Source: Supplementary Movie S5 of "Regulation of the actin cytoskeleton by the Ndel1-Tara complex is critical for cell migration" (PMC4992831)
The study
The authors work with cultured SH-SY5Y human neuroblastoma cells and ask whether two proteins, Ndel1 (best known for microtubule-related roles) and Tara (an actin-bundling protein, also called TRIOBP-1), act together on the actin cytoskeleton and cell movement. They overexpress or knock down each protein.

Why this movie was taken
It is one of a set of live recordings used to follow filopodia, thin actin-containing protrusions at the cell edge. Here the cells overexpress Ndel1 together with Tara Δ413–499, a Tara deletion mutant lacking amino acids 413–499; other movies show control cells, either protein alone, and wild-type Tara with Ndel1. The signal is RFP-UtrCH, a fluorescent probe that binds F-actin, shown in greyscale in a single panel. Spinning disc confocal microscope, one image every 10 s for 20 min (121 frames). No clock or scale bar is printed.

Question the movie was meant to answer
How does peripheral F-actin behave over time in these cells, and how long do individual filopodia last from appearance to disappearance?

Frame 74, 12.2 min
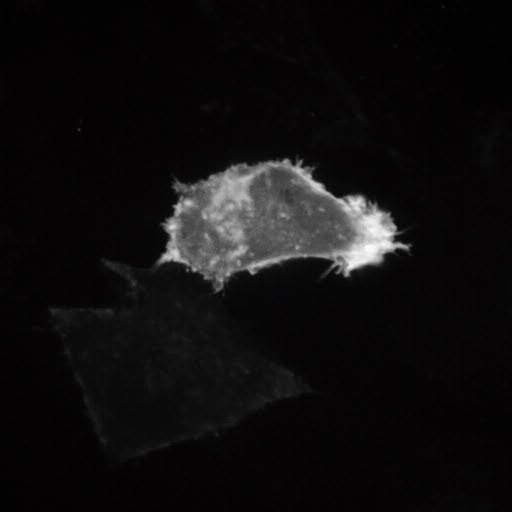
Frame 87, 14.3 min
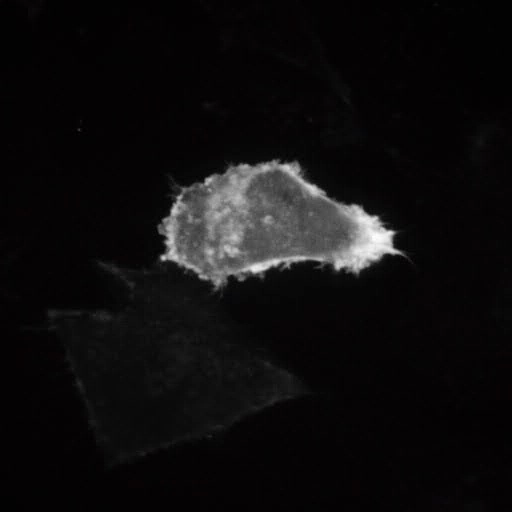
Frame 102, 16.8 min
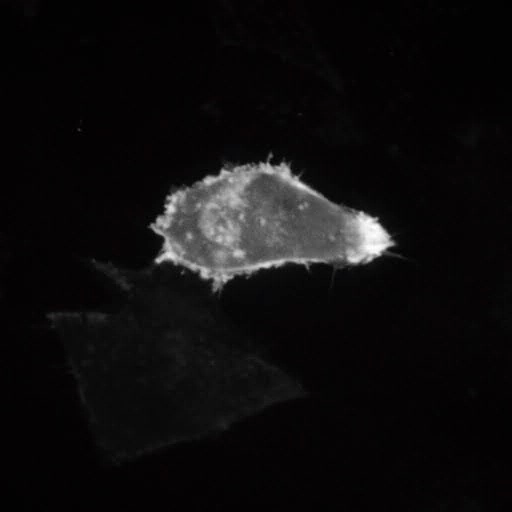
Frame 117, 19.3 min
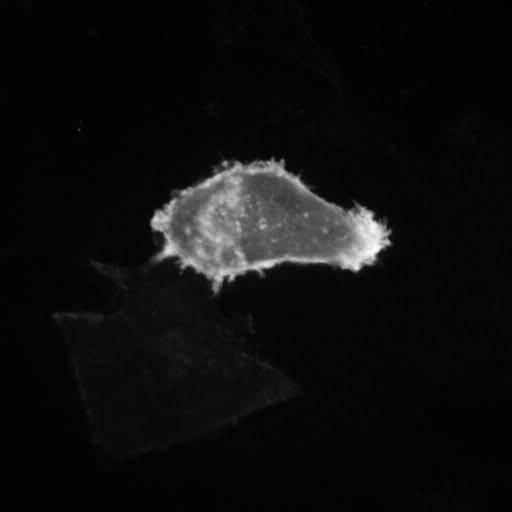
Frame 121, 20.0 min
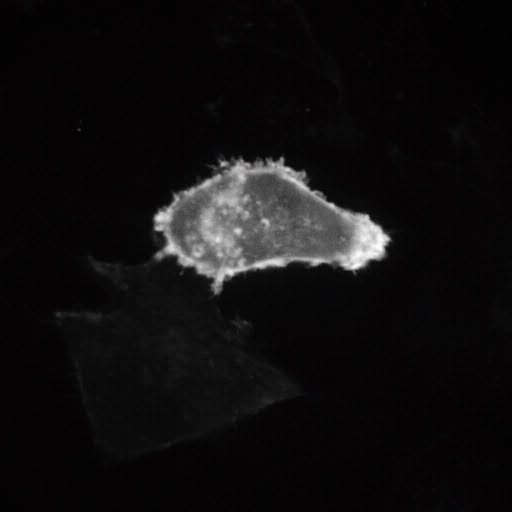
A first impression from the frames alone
Two distant filopodia become knobbed and vanish in the same interval, hinting at a cell-wide collapse event. Seen: around 17.0-17.3 min two filopodia on the lower edge, far apart along the cell, are extended. At 17.7 both are short and carry a knob at or near the tip, and by 18.0-18.2 both are gone. Shoulder spikes are curled or looped in the same interval, and the actin cap changes from a smooth cone to a blunt, knobbed cap. Known: in other cells, twist and rearward pull in the filopodial shaft can buckle or coil it. Inference: independent filopodia need not fail together, so a shared trigger such as a contractility pulse, calcium transient, membrane-tension change or loss of tip adhesion may act on the whole cell. Two filopodia are few, so coincidence is possible. The Tara deletion may make bundles easier to buckle, but this movie cannot test that.

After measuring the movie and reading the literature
Two cell spikes vanish together, probably by chance
Two thin actin spikes on one cell do bend, brighten at the tip and vanish within about 10 seconds of each other, but they start shrinking 30 seconds apart and spike losses over the whole movie are no more clustered than chance, so a cell-wide collapse is not shown, although several other spikes were lost around then and a weak link between a few spikes could not have been detected.

Two limits come first. The synchrony tests have little power for a few filopodia (two detected 9% of the time, eight 82%), and the movie has no calcium, myosin, membrane or z information, so the proposed trigger cannot be tested directly.

What is seen is one event: two filopodia on one cell. Both bend, shorten, brighten at the tip and are gone by about frame 109. The right one kinks sharply at frame 104 and then becomes short, thick and bright, its signal rising eight-fold. The left one gains a bright tip at 107-108. Internal sharpness does not fall, so a whole-field focus shift is unlikely; a shaft tipping into the focal plane could still contribute.

The simultaneity is weaker than it looked in sparse stills. The right filopodium is longest at frame 103, when the left is a stub; the left is longest at 106. One grows while the other fails.

Across 74 tracked filopodia, endings are no more clustered than chance (p=0.68), and summed length loss is no more synchronous than in shifted tracks (p=0.96). On the lower edge, 5 of 20 successive endings fall within 10 s, against 4.8 expected. A knobbed ending on the same edge at frame 69 has no knobbed partner.

Evidence on the other side: of seven real filopodia present during frames 103-109, five end there, including two at the cap, and two start and persist. The fraction ending at 107-109 is reached in only 8 of 113 windows, and the fraction shortening from frame 104 in 3 of 112. These counts are small, chosen after the fact, and include one track that is really the neighbouring cell's border. The five endings spread over 60 s, and the body does not contract. Movie S4 shows nominal loss synchrony (p=0.009, uncorrected).

Tip brightening of at least four-fold occurs in 5-20% of tracks in each of four other movies, so it is not evidence for an effect of the Tara deletion, though it is not a clean count of knobs.

The paper reports length, lifetime and number. Filopodial buckling and kinking are established (PMC8960877; PMC9068697), and coordinated folding is described in NG108-15 growth cones (PMC3705140).

Conclusion: most likely ordinary bending retractions that overlapped by chance (about 75%). A cell-wide collapse is not shown; partial coupling of a few filopodia remains possible. Nothing new is established.

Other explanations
1) Cell-wide trigger (contractility, calcium, tension): about 8%. For: 5 of 7 filopodia end in 103-109, shoulder loops, changed cap. Against: endings spread over 60 s (103, 105, 107, 108, 109), 2 of 7 start and persist, no area contraction, no clustering over the movie. Untested directly.
2) Local or partial coupling (lower edge, or lower edge plus cap, for example through cap reshaping): about 12%. For: both on one edge, cap spikes lost just before; another lower-edge pair ends at 97 and 98, about 27 px apart, both brightened (log2 1.89 and 1.08). Against: lower-edge pairs at chance; 30-s stagger.
3) Mainly optical or compression artefact: about 5%. For: single plane, blocky background; shafts tilting into focus may contribute to the brightening. Against: internal sharpness is not reduced, and kinks evolve over several frames.
4) Tara deletion making bundles easier to buckle: separate from 1-3, untested; one cell of this genotype, and tip brightening is also found in S1-S4.

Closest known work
Nearest for the bending: PMC8960877 (opened): filopodia bend, coil, buckle and shorten in many cell types, ascribed to twist. Same: bent F-actin shafts. Differs: single filopodia, often with a trapped tip; nothing on synchrony in the passages read.
PMC9068697 (opened): filopodial bundles kink and collapse in neuronal growth cones at cofilin-rich regions. Differs: kinks mainly near the base; cofilin imaged.
Nearest for coordination: PMC3705140 (opened): 'fold collapse' of NG108-15 neuroblastoma growth cones, with filopodia moving laterally, folding down and falling in number. Differs: a whole growth cone; here two named filopodia on a cell body, cause unknown.
PMC7933413 (opened): synchronised filopodial retraction after EGFR signalling in follicle cells, over hours.
PMC6689027 (search result only): myosin IIA and filopodial adhesion.
Left as new: nothing established; only one uncontrolled coincidence in an SH-SY5Y cell.

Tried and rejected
End-time clustering with uniform and jittered nulls: none. Length-loss synchrony with injected controls: none here, weak power. Lower-edge pairs: chance rate. Area, edge loss, cap intensity, sharpness: nothing exceptional over 103-109, though the 108-109 edge loss is at the 95th percentile. Fraction of filopodia ending or shortening in the window: high but not extreme, and post hoc; this went against my reading and lowered my confidence. A sudden shortening of a left-corner track at frame 107, which looked like a further synchronous loss, was the neighbouring cell's border. My earlier statement that right-tip spikes stood through the event was wrong: their tracks end at 105 and 107. The strongest S3-named folder (other3, Movie S2) brightening case was not a knobbed filopodium, so brightening rates are not knob counts. S4 loss synchrony (p=0.009) was not followed up.

